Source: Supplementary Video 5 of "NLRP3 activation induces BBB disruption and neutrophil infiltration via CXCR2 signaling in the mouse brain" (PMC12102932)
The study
The authors use mice carrying a gain-of-function NLRP3 mutation (D301N) switched on in neutrophils by Ela-Cre, and study neutrophils, the blood-brain barrier and CXCR2 signalling in the brain.

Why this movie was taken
It belongs to the CXCR2-blocking experiment. An NLRP3 active mutant mouse received a CXCR2 antagonist (SB225002, 0.5 mg/kg, intraperitoneally, every 24 h for 7 days); a companion movie shows a mutant given diluted DMSO. Live cortex was imaged by two-photon microscopy through a cranial window after intravenous 10 kDa Texas Red-dextran, which marks the blood plasma. Left: original red signal. Right: the same field in a rainbow intensity scale (blue low, red high). The printed clock runs from 00:00:00 to 00:29:00 in 1 min steps. Scale bar 50 µm.

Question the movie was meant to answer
How is the dextran signal distributed inside and outside the vessels over about 30 min in a treated mutant mouse?

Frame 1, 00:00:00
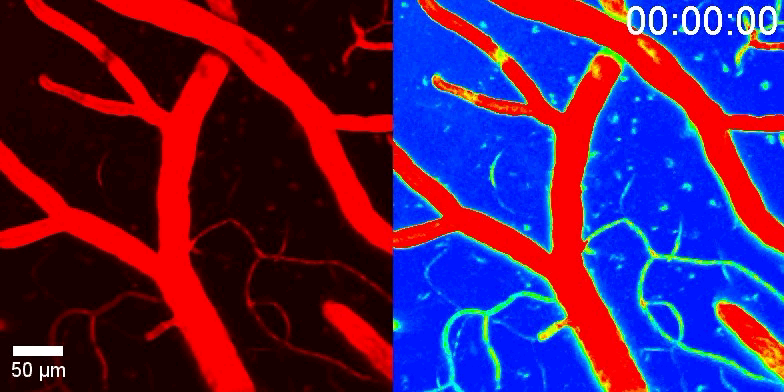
Cortical vessels carry plasma past brain tissue that their endothelium normally seals off. Tight junctions and sparse vesicle transport, supported by pericytes and astrocyte endfeet, let very little 10 kDa dextran cross. In this mutant, neutrophils carry overactive NLRP3, which can drive inflammasome signalling and IL-1β release; activated neutrophils can damage the barrier with proteases and oxidants. CXCR2 guides neutrophil mobilisation and recruitment, so the antagonist tests whether limiting its signalling preserves the barrier. Neutrophils are unlabelled here, so only plasma tracer is reported.

At clock zero, the barrier holds most of the tracer in the blood: branching trunks about 30 µm wide are filled, while the parenchyma sits near the bottom of the intensity scale. Fine capillaries join a wide trunk directly, suggesting a venule. They look dimmer probably because they hold little plasma within the optical section, and the blunt vessel ends probably leave that section. The thin rim along large vessels could be blur as easily as leakage. Scattered faint spots in the tissue may be capillary cross-sections, tracer-laden perivascular cells or autofluorescence. Leakage should appear as a spreading, rising parenchymal signal. Saturated trunks cannot report modest changes in plasma dextran, and one baseline frame cannot show that the drug works.

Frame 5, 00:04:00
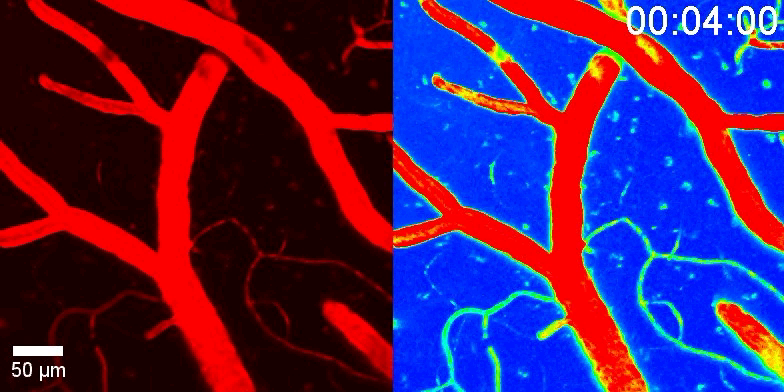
The blood is losing some tracer while the tissue may be gaining a little. Over four minutes the capillaries drop slightly, and saturation begins to break up in the side branches and the lower end of the main trunk. The kidney filters 10 kDa dextran quickly, so renal clearance is the likely cause, along with escape into peripheral tissues; bleaching is less likely because flow keeps replacing the plasma. A small focus shift could contribute, since the isolated capillary arc between the trunks shortens.

The parenchyma rises slightly, by about 5%, without a cloud or widening rims, so a faint diffuse leak and an instrumental drift are both possible.

Beside the main trunk, one capillary branch is probably stalled. From the start it is brighter than its neighbour and broken by dark gaps, which change place by several micrometres between minutes, as if unlabelled blood cells were shifting in a nearly stationary, cell-poor plasma column. The cells cannot be identified, so this is not evidence of a neutrophil plug. Streaks inside the larger branches probably reflect blood cells excluding dextran.

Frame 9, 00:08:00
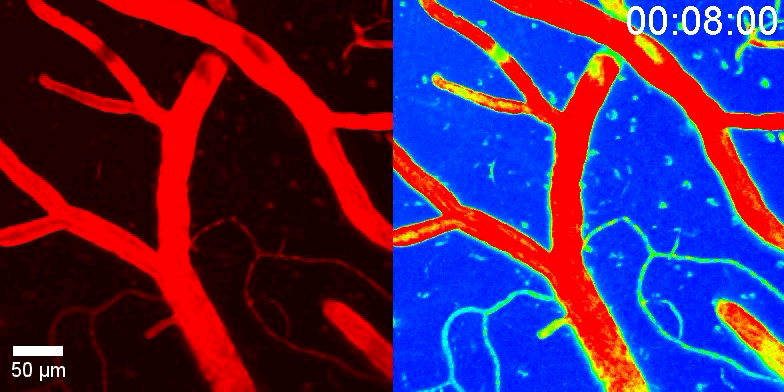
The stalled capillary beside the main trunk starts to flow again. Its dark gap persists through 00:06:00, when it lies roughly 10 µm closer to the branch junction, and by 00:07:00 dextran fills the branch evenly. At that moment the branch's signal nearly halves to about its neighbour's level, while the neighbour falls only a little. A stationary column poor in red cells would look bright and then dim once red cells stream through it again; dextran trapped from an earlier, higher plasma level may add to the difference. A stall seen in every frame for at least six minutes is long: in mouse cortex most individual stalls last under 8 s (PMC10495839). Neutrophils can stall capillaries in other settings, but a red cell, another leukocyte or a platelet clump would look the same, and one release cannot be credited to CXCR2 blockade.

Plasma dextran keeps falling: other capillaries dim and saturation breaks up further in the side branches. The parenchyma keeps creeping up, now by nearly a tenth, with no focus around the reopened capillary, so that segment is not the evident source of any leak.

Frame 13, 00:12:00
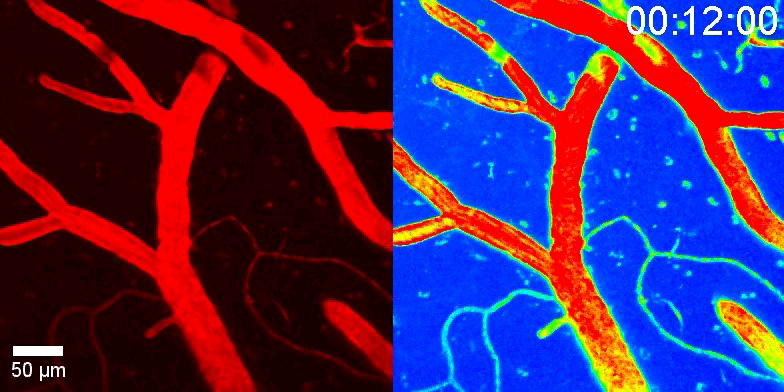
Blood in the left-hand side branch now shows its layered flow, which strengthens the venule reading. As plasma dextran falls and saturation lifts, two darker bands run from the two merging branches toward the main trunk, with a brighter line between them. Red cells concentrate in each stream's core and exclude dextran, while plasma lines the walls; in simulated converging vessels a cell-free region forms where the streams meet (PMC4735796). Blood therefore probably drains from the branches into the trunk.

The loss of tracer continues: saturation now breaks up along the lower half of the main trunk and begins to do so in the lower limb of the widest vessel, while the capillaries dim only slightly. The reopened capillary remains filled.

The parenchyma moves the opposite way. Its signal is nearly a fifth above the start, rising similarly close to and far from vessels, with no halo. Blur from the vessels should fade with them, so a slow, diffuse escape of dextran is plausible, though detector or focus drift is not excluded. The amount is small and cannot account for the falling plasma signal.

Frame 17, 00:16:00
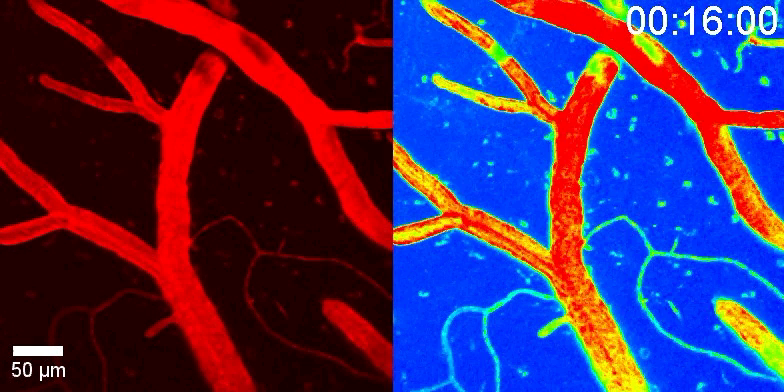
Plasma tracer continues to clear, and falling saturation now exposes a second confluence. Where the two upper branches merge before entering the main trunk, darker cores separated by a brighter line become visible by 00:15:00 and remain at 00:16:00. In the left-hand branch the central line is distinct at 00:13:00 and 00:14:00, blurs at 00:15:00 and returns at 00:16:00, as expected if cell-rich streams run side by side with little mixing and shift slightly. Two such junctions strengthen the case that these branches drain into a venule, although flow direction is inferred rather than tracked.

The lower trunk, the side branches and the widest vessel's lower limb all lose saturation, which fits one falling plasma pool; the widest vessel's upper stretch is still too saturated to report. Most capillaries barely change. The isolated arc is reduced to faint fragments, so slight focus drift may add to the dimming.

Outside the vessels the diffuse signal is about a quarter above the start and many discrete tissue spots begin to brighten. No halo spreads from any vessel. Together these suggest a little dextran may be reaching the tissue and being collected by cells, but drift remains possible.

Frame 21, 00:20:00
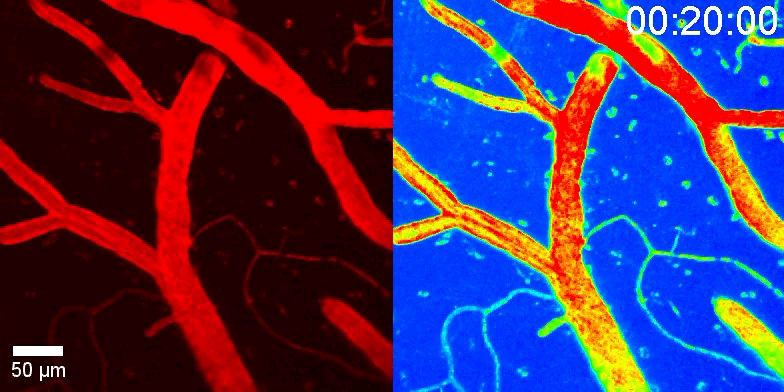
The whole circulation keeps losing tracer while the tissue slowly gains signal. The widest vessel's lower limb drops further and its upper stretch begins to mottle by 00:20:00, and the main trunk loses saturation further up its length. Decline in both vessels fits falling dextran in the shared blood; their different timing probably reflects starting brightness and depth rather than separate losses.

In the left-hand branch, the bright line between the two streams blurs around 00:19:00 and is distinct again a minute later, which suits a moving plasma layer between cell-rich streams better than a fixed structure.

One of the capillaries between the large vessels brightens by about a quarter at 00:19:00 and 00:20:00 while its neighbours continue to dim. Plasma concentration cannot rise in one segment alone, so this is probably a passing stretch poor in red cells or a brief slowing. A short capillary spur lengthens where the isolated arc has faded, so slight focus drift probably continues.

The diffuse parenchymal signal is now more than a quarter above the start, and the tissue spots, about 10 µm across, stand out more clearly. No halo forms. The combination points to weak extravascular accumulation, without showing where dextran crossed.

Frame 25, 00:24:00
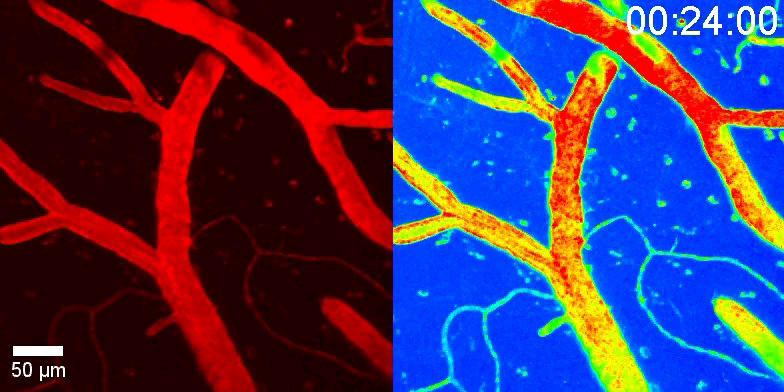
The blood keeps losing tracer, and the left-hand branch shows that its two streams do not share the vessel in a fixed way. The bright line between them fades at 00:21:00, returns near the middle of the vessel at 00:22:00, then weakens again by 00:24:00. A plasma layer would smear like this as flow or red-cell content changed in either feeder. One-minute sampling cannot show how fast this happens.

The capillary that had stalled earlier brightens along its whole visible length at 00:21:00, by about 40%, and is back to its former level a minute later. No dark gap appears, so a short run of plasma with few red cells, or a brief halt, is more likely than a change in dextran. It supports reading its earlier brightness as a cell-poor column.

Plasma dextran falls further in both large vessels, and the left-hand branch settles a step lower. The short spur shrinks back, supporting focus drift over new perfusion.

The parenchyma has no halo, but its diffuse signal continues up to about 30% above the start and most tissue spots brighten further while capillaries dim. Capillary cross-sections should dim too, so cells collecting a little escaped dextran are a fair guess, with focus drift the main alternative.

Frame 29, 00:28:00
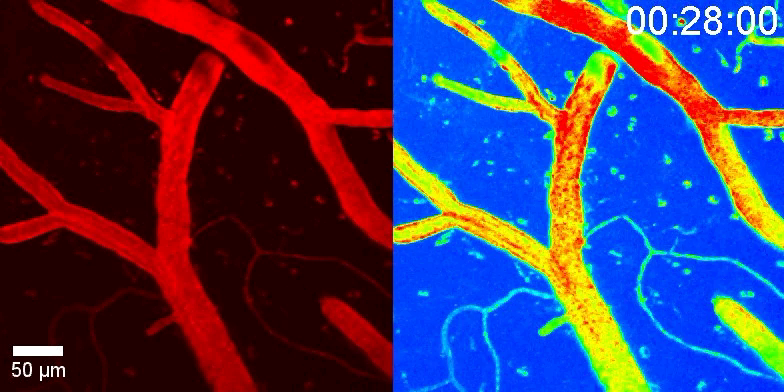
Blood in the left-hand branch again runs as two side-by-side streams: the bright line between them returns by 00:25:00, breaks up at 00:26:00 and is visible again at 00:27:00 and 00:28:00. Its return after fading suits a plasma layer that shifts or smears with flow in the feeders. The lower feeder has had bright edges around a darker core since early in the recording, and the upper feeder now shows the same more weakly. That is expected where red cells fill the core and plasma lines the wall; tracer bound to or taken up by endothelium could add to the edges but not explain the midline. The step in a feeder at 00:26:00 is tissue motion during scanning, since the whole field shifts by about 1 µm then; it is not constriction.

Plasma dextran keeps falling slowly, with saturation thinning in the main trunk and the widest vessel's lower limb. Capillaries stay continuous. After 28 minutes no vessel has a halo, but the parenchyma stands nearly a third above its starting signal and most tissue spots are about twice as prominent as at the start. The barrier has no gross focal leak here; a weak diffuse one is suggested.

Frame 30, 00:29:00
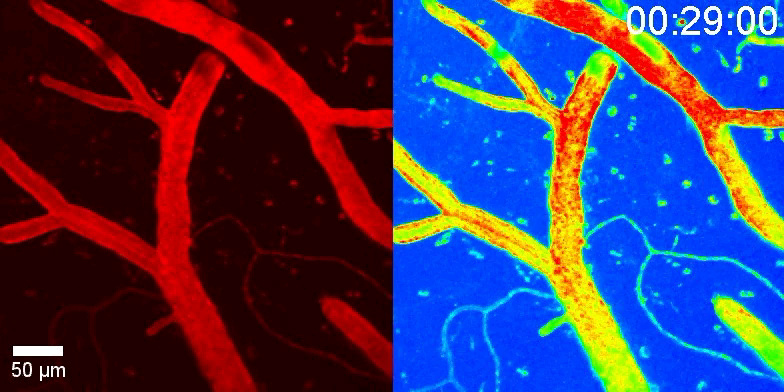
The barrier ends the recording still holding most of the dextran in the blood, but the tissue does not look quite as it began. In this last minute little changes: no halo surrounds a venule or capillary, the capillaries remain continuously filled, and the left-hand branch still carries two streams with a plasma line between them.

Over 29 minutes, plasma dextran fell slowly, probably through the kidney, with slight focus drift possibly adding to it. Over the same time the diffuse parenchymal signal rose by about a third, evenly near and far from vessels, and about 30 of 38 discrete spots brightened. In the companion PBS-treated control movie the parenchyma stays flat as plasma dims; in the DMSO-treated mutant it about doubles and forms visible clouds. This treated mouse lies between them, which is compatible with CXCR2 blockade limiting the leak rather than abolishing it. Starting brightness and probably imaging settings and depth differ between movies, and each is one animal, so the comparison is only suggestive. Replicate animals and labelled neutrophils are still needed.

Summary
Brain endothelium, sealed by tight junctions and supported by pericytes and astrocyte endfeet, normally keeps 10 kDa dextran in the plasma. Neutrophils with overactive NLRP3 could weaken that seal, and CXCR2 blockade should limit their recruitment, but they are unlabelled here. At 00:00:00 dextran fills the vessels and the parenchyma is near background. From 00:04:00 plasma dextran falls visibly in capillaries, side branches and the lower trunk, and by 00:12:00 in the widest vessel's lower limb. Renal clearance is the likely cause, with slight focus drift contributing. One capillary is probably stalled from the start, with dark gaps that shift place, and flows again by 00:07:00. As saturation lifts, paired streams appear at branch confluences, in the left-hand branch by 00:12:00 and in the upper branches by 00:15:00, suggesting a draining venule. No halo spreads from any vessel, but the diffuse parenchymal signal creeps up throughout, to about a third above its start, and most discrete tissue spots brighten.

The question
Dextran stays overwhelmingly inside the vessels for 29 minutes, and its main change is a decline there. Outside, there is no cloud and no halo, so gross leakage is absent. There is, however, a slow rise: about 10% by 00:08:00, 25% by 00:16:00 and 33% by 00:29:00 in displayed signal, similar close to and far from vessels. Blur from dimming vessels should fall, so a weak diffuse leak is plausible; focus or detector drift could also contribute. By the same measure, the PBS control movie stays flat while its plasma dims, and the DMSO-treated mutant about doubles with visible clouds. The treated mouse therefore lies between them, compatible with partial protection. In another two-photon study, with 40 kDa dextran, extravascular signal rose about 1.2-fold in control mice and 3-fold in stressed mice over 30 min (PMC6117335). One animal per movie, differing starting brightness and stepped low intensities prevent a firm claim; replicates and quantified raw data are needed. CXCR2 blockade might also act on endothelium, as it partly does in a human brain endothelial cell line (PMC6387364).

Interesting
First, about 30 of 38 discrete spots, roughly 10 µm across, brighten mainly after 00:12:00, about doubling their contrast while plasma dims; the few that fade are mostly capillary fragments. Similar spots appear in the PBS-treated mutant movie. Perivascular scavenger cells, known to take up macromolecules (PMC5423774), may be collecting escaped tracer; focus drift onto autofluorescent cells is an alternative. Confidence is moderate that they brighten and low for their identity. Z-stacks, pre-injection images and CD206 or Iba1 labelling would test this.

Second, the midline between paired streams blurs at 00:15:00, 00:19:00, 00:21:00 and 00:24:00 and returns each time. Feeder flow or haematocrit may fluctuate, perhaps through arteriolar vasomotion. Confidence is moderate for layered flow and low for the cause. Fast line scans with labelled red cells in both feeders would test it.

Third, the capillary branch that looks stalled for at least six minutes nearly halves its signal when it reopens at 00:07:00, and brightens again for a single frame at 00:21:00. A column poor in red cells explains both better than trapped dextran. Most cortical stalls last under 8 s (PMC10495839), so this one is long. Confidence is moderate for a stall and low for the cell responsible. Ly6G labelling and faster imaging, comparing stall rates with DMSO-treated mutants, would test it.

